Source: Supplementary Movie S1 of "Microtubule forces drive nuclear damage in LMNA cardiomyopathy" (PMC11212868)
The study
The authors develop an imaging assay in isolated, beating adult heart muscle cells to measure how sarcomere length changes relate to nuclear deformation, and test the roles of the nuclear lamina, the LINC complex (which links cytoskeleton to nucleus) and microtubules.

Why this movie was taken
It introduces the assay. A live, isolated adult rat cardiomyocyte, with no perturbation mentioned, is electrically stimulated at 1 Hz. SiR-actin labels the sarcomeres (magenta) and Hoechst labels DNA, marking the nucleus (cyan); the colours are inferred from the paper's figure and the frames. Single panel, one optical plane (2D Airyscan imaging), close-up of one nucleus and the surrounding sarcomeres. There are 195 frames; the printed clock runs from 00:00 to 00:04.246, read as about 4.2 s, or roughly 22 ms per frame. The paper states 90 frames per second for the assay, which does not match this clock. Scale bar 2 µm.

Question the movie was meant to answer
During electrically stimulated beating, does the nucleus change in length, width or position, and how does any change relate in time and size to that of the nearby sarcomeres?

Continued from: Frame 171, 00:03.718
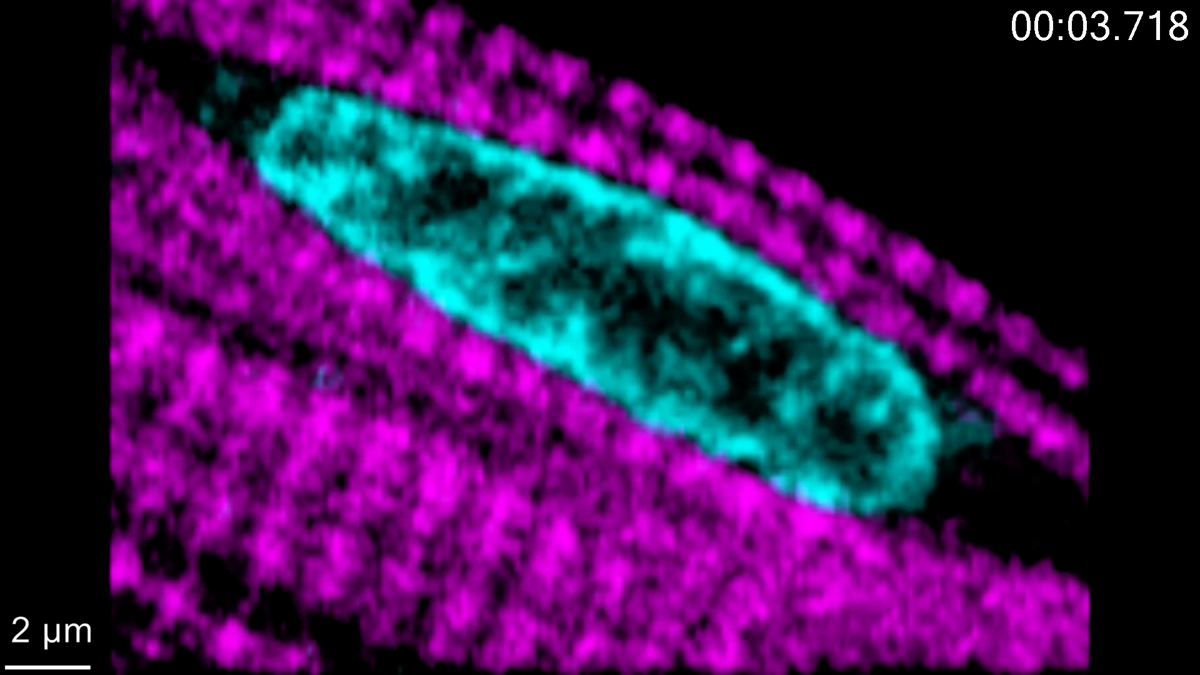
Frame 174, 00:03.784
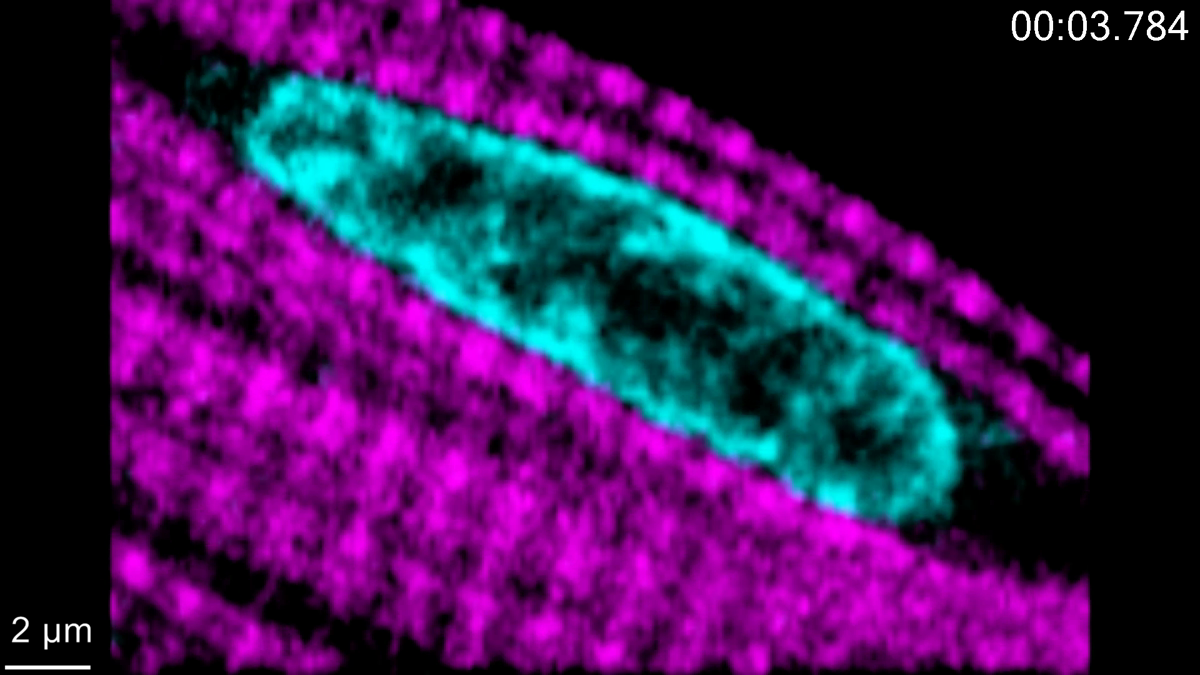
The fourth twitch reaches its peak and turns into relaxation, presumably as calcium removal lets crossbridges detach faster than they form. Contraction carries both poles of the nucleus about 0.3–0.4 µm farther by 3.740 s with no clear change in its 17.7 µm length, so transport again outlasts compression. The nucleus then stands nearly still until 3.762 s, with its width rising to about 3% above rest. In the last 22 ms its trailing pole returns 0.8–0.9 µm while the leading pole moves back less than 0.2 µm, so the nucleus relengthens to about 18.6 µm. Edge-myofibril beads spread from about 1.56 to 1.63 µm as it does so, with no resolvable lag.

Reversal comes roughly 100 ms after onset, as in earlier beats. The trailing pole again returns faster, as expected of the end that travelled farther, but which pole turns first cannot be settled while they are recorded at different moments in each frame. The repetition strengthens the case for reproducible, largely elastic strain; recoil and re-stretching by myofibrils remain inseparable.

The inner-flank rim notch is still clear as the nucleus relengthens, so it does not simply track compression; a local chromatin gap fits somewhat better than a compression fold.

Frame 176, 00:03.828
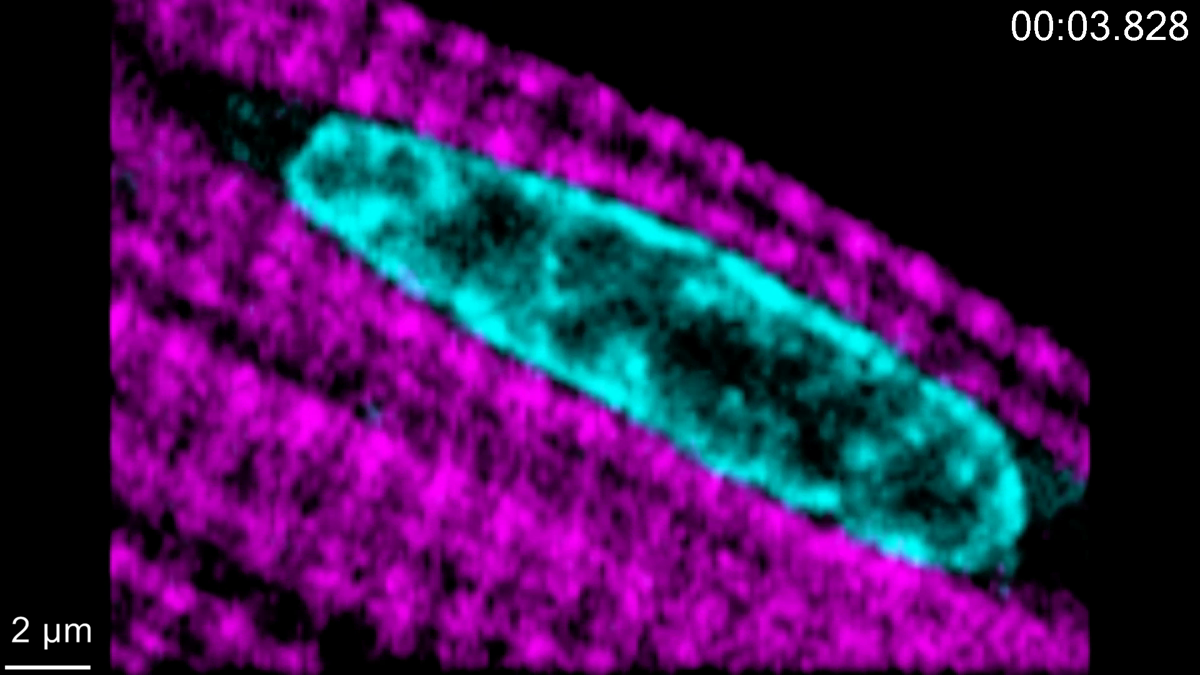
The cell is in its fastest phase of relaxation, and for the fourth time its nucleus nears resting length while still displaced. In the first 22 ms the trailing pole returns about 1.3 µm and the leading pole roughly 0.6 µm, so the nucleus relengthens from about 18.6 to 19.3 µm, a value probably stretched slightly by line scanning during fast motion. Over the next 22 ms both poles move about 0.7 µm with no clear length change, leaving about 0.6 µm still to go. Edge-myofibril beads spread from about 1.6 to 1.7 µm, again with no resolvable lag. A faint Hoechst speck among the deeper myofibrils, perhaps mitochondrial DNA, travels about 1.5 µm alongside, so the myofibrils inside of the nucleus probably share this transport.

Nucleus and cell edge also return inward by about 0.4–0.5 µm as the cell slims. The Hoechst-rich strand remains distinct even during this fast return, so the chromatin pattern deforms and recovers with the nucleus without rearranging.

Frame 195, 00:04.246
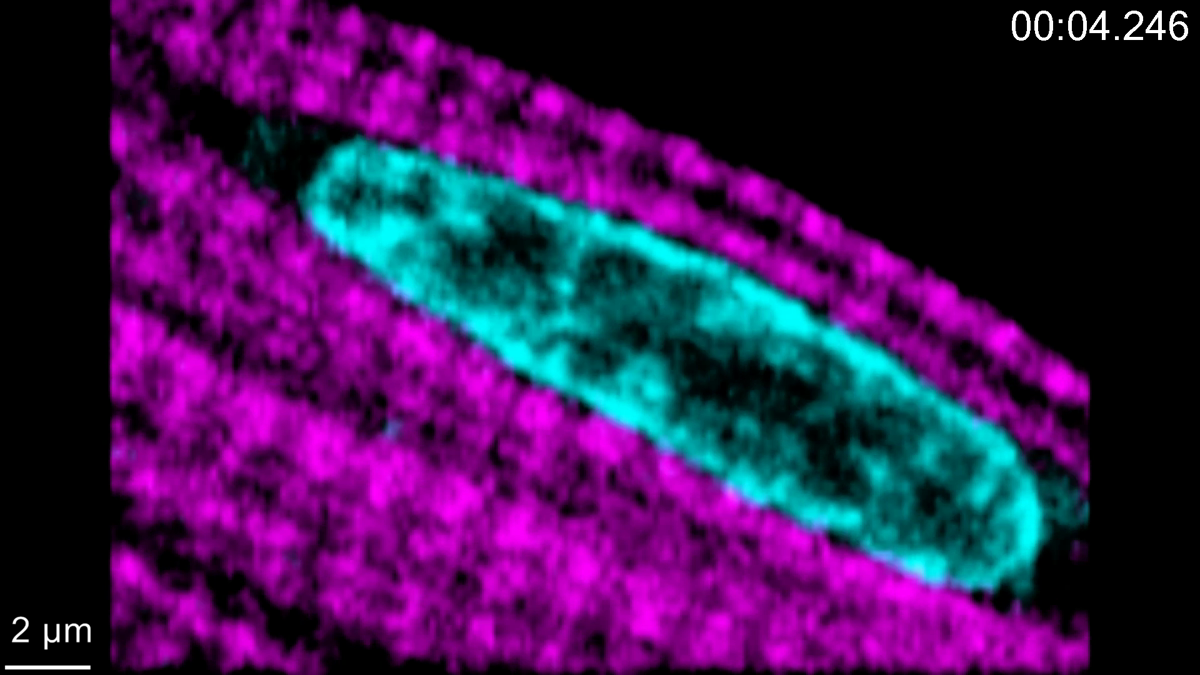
The cell finishes its fourth relaxation and rests in diastole, presumably as the last crossbridges detach. The nucleus stays near 19 µm long while both poles move another 0.6 µm or so along the myofibrils, mostly by 3.960 s and nearly all by about 4.03 s. The Hoechst speck in the deeper myofibrils moves about as far and edge-myofibril beads stay near 1.7 µm apart, so this tail is again transport with little local strain. The nucleus also settles about 0.2 µm inward.

The chromatin pattern, including the Hoechst-rich strand, matches the previous two diastoles, so these beats left no visible rearrangement.

Across four beats, the nucleus shortens 7–8% and widens 3–5% while nearby sarcomeres shorten roughly 10%, with no lag resolvable at 22 ms. It recovers its dimensions within about 200 ms but its position only after 350–450 ms, with no residual deformation visible. This fits tight, largely elastic coupling, with nuclear strain about three-quarters of sarcomere strain; whether LINC complexes, lamina or microtubules set it requires perturbing them.

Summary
In this adult rat cardiomyocyte, the nucleus behaves as a deformable body embedded among contracting myofibrils. Stimuli presumably release calcium, recruiting crossbridges. Four twitches begin near 0.70, 1.69, 2.68 and 3.67 s, matching 1 Hz pacing. In each, the nucleus shortens from about 19.2 to 17.7 µm and widens from about 4.6 to 4.75 µm within 60–100 ms, while edge-myofibril spacing falls from about 1.73 to 1.56 µm. The trailing pole travels 3.3–3.8 µm and the leading pole 2.1–2.4 µm, so the nucleus is compressed and carried. The cell edge moves outward by up to 0.9 µm and deeper myofibrils by about 0.6 µm, so the cell thickens as it shortens.

Motion reverses roughly 80–100 ms after onset. Nuclear length and local sarcomere spacing recover together by about 0.86, 1.85, 2.84 and 3.83 s. A slow tail then carries the nucleus another 0.5–0.9 µm without measurable local strain, ending near 1.14, 2.09, 3.10 and 4.03 s, probably as sarcomeres elsewhere finish relengthening. Each diastole returns to the same nuclear length within about 0.5%, consistent with largely elastic deformation. Between about 1.9 and 2.4 s the visible chromatin pattern changes once and for the rest of the movie, probably because the optical section shifts slightly.

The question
The movie answers it for length, width and position in one cell. With every beat the nucleus shortens 7–8%, widens 3–5% and moves micrometres along the myofibrils (contractions at 0.682–0.792, 1.672–1.782, 2.662–2.772 and 3.652–3.762 s). The widening is small but many times the resting fluctuation. Nearby sarcomeres shorten 9–11%, so nuclear strain is about three-quarters of sarcomere strain here; edge beads stand in for all neighbouring sarcomeres, so the ratio is approximate. No lag is resolvable at 22 ms in shortening or recovery (for example 1.804–1.848 s). Full return of position comes later than that of length. One cell and one plane cannot identify LINC, lamina or microtubule contributions.

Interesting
First, nuclear length recovers within 200 ms, but position takes 350–450 ms. Sarcomeres elsewhere may relax more slowly, or every sarcomere may keep a 1–2% residual strain too small to see here. I am confident of the slow tail, not its cause; during fast release, line scanning exaggerates how far length runs ahead of position. Whole-cell sarcomere and calcium imaging would test this.

Second, the trailing pole appears to move first in contraction and release, but most of this is explained by its being recorded roughly 10 ms after the leading pole in each frame. It does travel farther, as expected of the end farther from the stationary point. A true travelling load is not supported; rotating the scan direction would settle it.

Third, the change between 1.9 and 2.4 s brings a Hoechst-rich strand, a rim notch and faint Hoechst-channel signal in the pocket ahead of the leading pole, all of which stay. Changes inside and outside the nucleus together favour a new optical section, by focus drift or slight cell movement, over chromatin remodelling. The pattern then survives two more beats unchanged, except that the notch deepens in contraction. The pocket signal could be mitochondrial DNA, mitochondrial autofluorescence or out-of-focus nucleus; mitochondria do pack at cardiomyocyte nuclear poles (PMC9527904). A mitochondrial dye, an unstained control and z-stacks would distinguish these.

